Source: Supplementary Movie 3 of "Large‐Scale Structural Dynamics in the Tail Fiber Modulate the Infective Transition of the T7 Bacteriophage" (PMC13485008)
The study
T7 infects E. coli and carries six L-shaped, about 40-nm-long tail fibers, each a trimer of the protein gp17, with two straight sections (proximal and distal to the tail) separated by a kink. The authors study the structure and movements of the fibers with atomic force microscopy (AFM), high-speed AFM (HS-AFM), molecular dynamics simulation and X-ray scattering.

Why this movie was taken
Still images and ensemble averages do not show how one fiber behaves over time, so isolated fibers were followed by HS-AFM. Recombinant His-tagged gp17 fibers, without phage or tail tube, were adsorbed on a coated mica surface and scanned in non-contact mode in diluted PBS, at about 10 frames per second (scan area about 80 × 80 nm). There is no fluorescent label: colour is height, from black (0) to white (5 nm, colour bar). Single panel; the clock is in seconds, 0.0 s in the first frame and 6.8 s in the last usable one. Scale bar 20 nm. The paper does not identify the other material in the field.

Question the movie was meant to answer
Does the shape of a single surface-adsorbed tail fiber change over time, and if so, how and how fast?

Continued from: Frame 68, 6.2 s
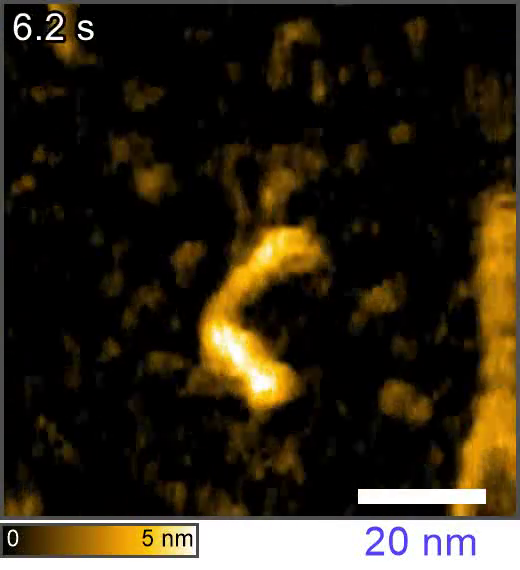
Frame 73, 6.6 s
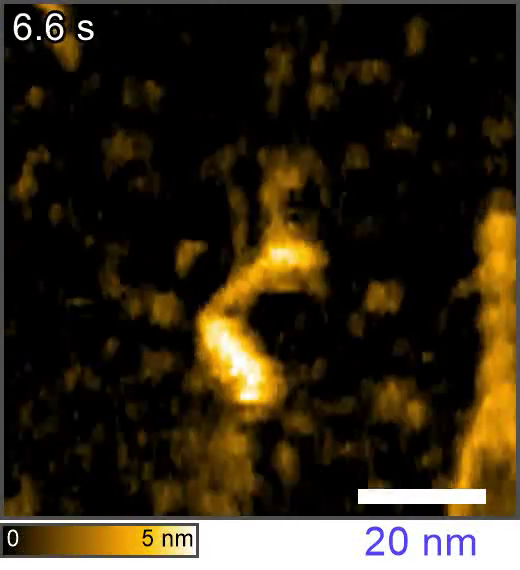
The fiber stays bent, now for about 1.5 s since refolding, and its angle hardly changes, near 95 degrees. Between 6.4 and 6.6 s both arms turn the same way by only about 5 degrees, the short arm outward and the long arm toward the inside of the bend. With the kink and nearby patches still, this could be a slight pivot of the whole gp17 molecule about a held kink, but so small a turn in a single scan is no more than its usual jitter.

The long arm's loose end changes more: it stretches into a fine point at 6.3 s, broadens at 6.4 s, and by 6.6 s bends over its outer third, with a low, flat-edged shelf below. It probably shifted during scanning, by thermal motion or a tip push. The slim shaft beside the kink is unchanged throughout, so the shape changes are in the bulky end beyond it.

The short arm ends flat above an enlarged smear, as at 3.1 s, suggesting its tip is again moving or dragged.

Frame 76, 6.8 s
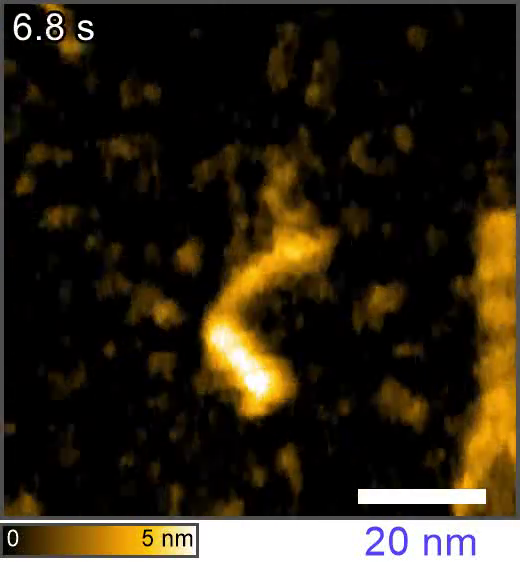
The fiber ends the movie in its bent resting state, about 1.7 s after refolding, with its arms still meeting at roughly 90 to 100 degrees. By 6.7 s the long arm has turned back outward by about 10 degrees, and by 6.8 s the short arm lies within 5 degrees of its direction at 6.6 s, so the slight common turn seen then was just jitter.

The short arm's end forks at 6.7 s and closes into one blunt tip by 6.8 s, while the smear beyond it clears. The gp17 trimer therefore lost nothing at the cut-off end; its tip was probably moving or being dragged. The long arm's outer part straightens to a point, then curves again, while its shaft stays slim.

Over the movie, this fiber mostly keeps a bent shape with restless ends, but it once folded further and once opened almost straight, each seen in a single scan. That supports a flexible kink between a slim, probably proximal arm and a thick, probably distal one, while the shares due to gp17, mica adhesion and tip force remain unresolved.

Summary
A T7 tail fiber is a gp17 trimer with two stiff sections joined at a kink. Having no motor or ATP, it can change shape only by thermal motion, restrained here by mica and perhaps pushed by the scanning tip. This fiber spent most of the movie bent near a right angle (about 97 degrees on average, varying by about 7), with its kink staying in place beside fixed patches (0.0, 1.8, 3.3, 5.1 and 6.8 s). Its loose ends shifted by a few nanometres between scans. The short, thick arm also appeared broken at 2.9 s and cut off at 3.1 s, but was whole again by 3.3 s, so the trimer did not come apart. At 3.6 s the fiber folded to about 75 degrees, reopening by 3.7 s. Between 4.8 and 4.9 s its short arm swung outward by about 80 degrees, leaving the fiber nearly straight and about 41 nm long. By 5.1 s it had refolded, and it stayed bent for the remaining 1.7 s. On a phage, such a hinge could help fibers leave the capsid and reach the bacterial surface, but this movie does not test that.

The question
Yes, this fiber's shape changes. The movie answers "whether" clearly for one molecule, and "how" and "how fast" only partly. The clearest evidence is the sequence 4.8, 4.9 and 5.1 s: bent, nearly straight, bent again, with the kink staying in place to within a few nanometres. The folding at 3.4, 3.6 and 3.7 s supports the same hinge in the closing direction. The movie holds 51 distinct scans, about 0.14 s apart. The opening and the return each took no more than about one such interval, and the straight state was seen in only one scan, so these are limits set by the scan rate. One opening gives no reliable rate or equilibrium. The study's simulation shows the same junction both straight and bent without a surface or tip, so gp17's own flexibility could suffice, but the movie cannot separate it from mica adhesion or tip force.

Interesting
1. The short arm is taller and thicker than the inner long arm in every scan, and the long arm is slim beside the kink and broader at its free end. This matches the modelled gp17, with a slim coiled-coil proximal shaft carrying anchor domains and a thicker distal section. In another movie of the study, described as uncoiling of the proximal region, it is the slim arm that disappears. I am fairly sure that the short arm is distal, though baseline shifts change the apparent sizes. Labelling the His tag, or imaging truncated gp17, would confirm it.

2. After straightening, the fiber returned to the same side and nearly the same angle, and it never bent the opposite way. The kink may have a preferred direction, or the arm may have found its old adhesion site. My confidence is low, since this happened once. Many fibers on different coatings, at several tip forces, together with kink mutants, could separate these.

3. The short arm repeatedly stepped sideways partway along (2.5, 2.9, 3.3, 4.1 and 5.6 s), suggesting a second compliant point, perhaps a boundary between domains of the distal section. My confidence is low, because movement between scan lines looks similar. Faster scanning, a rotated scan direction and simulated bending would test it.

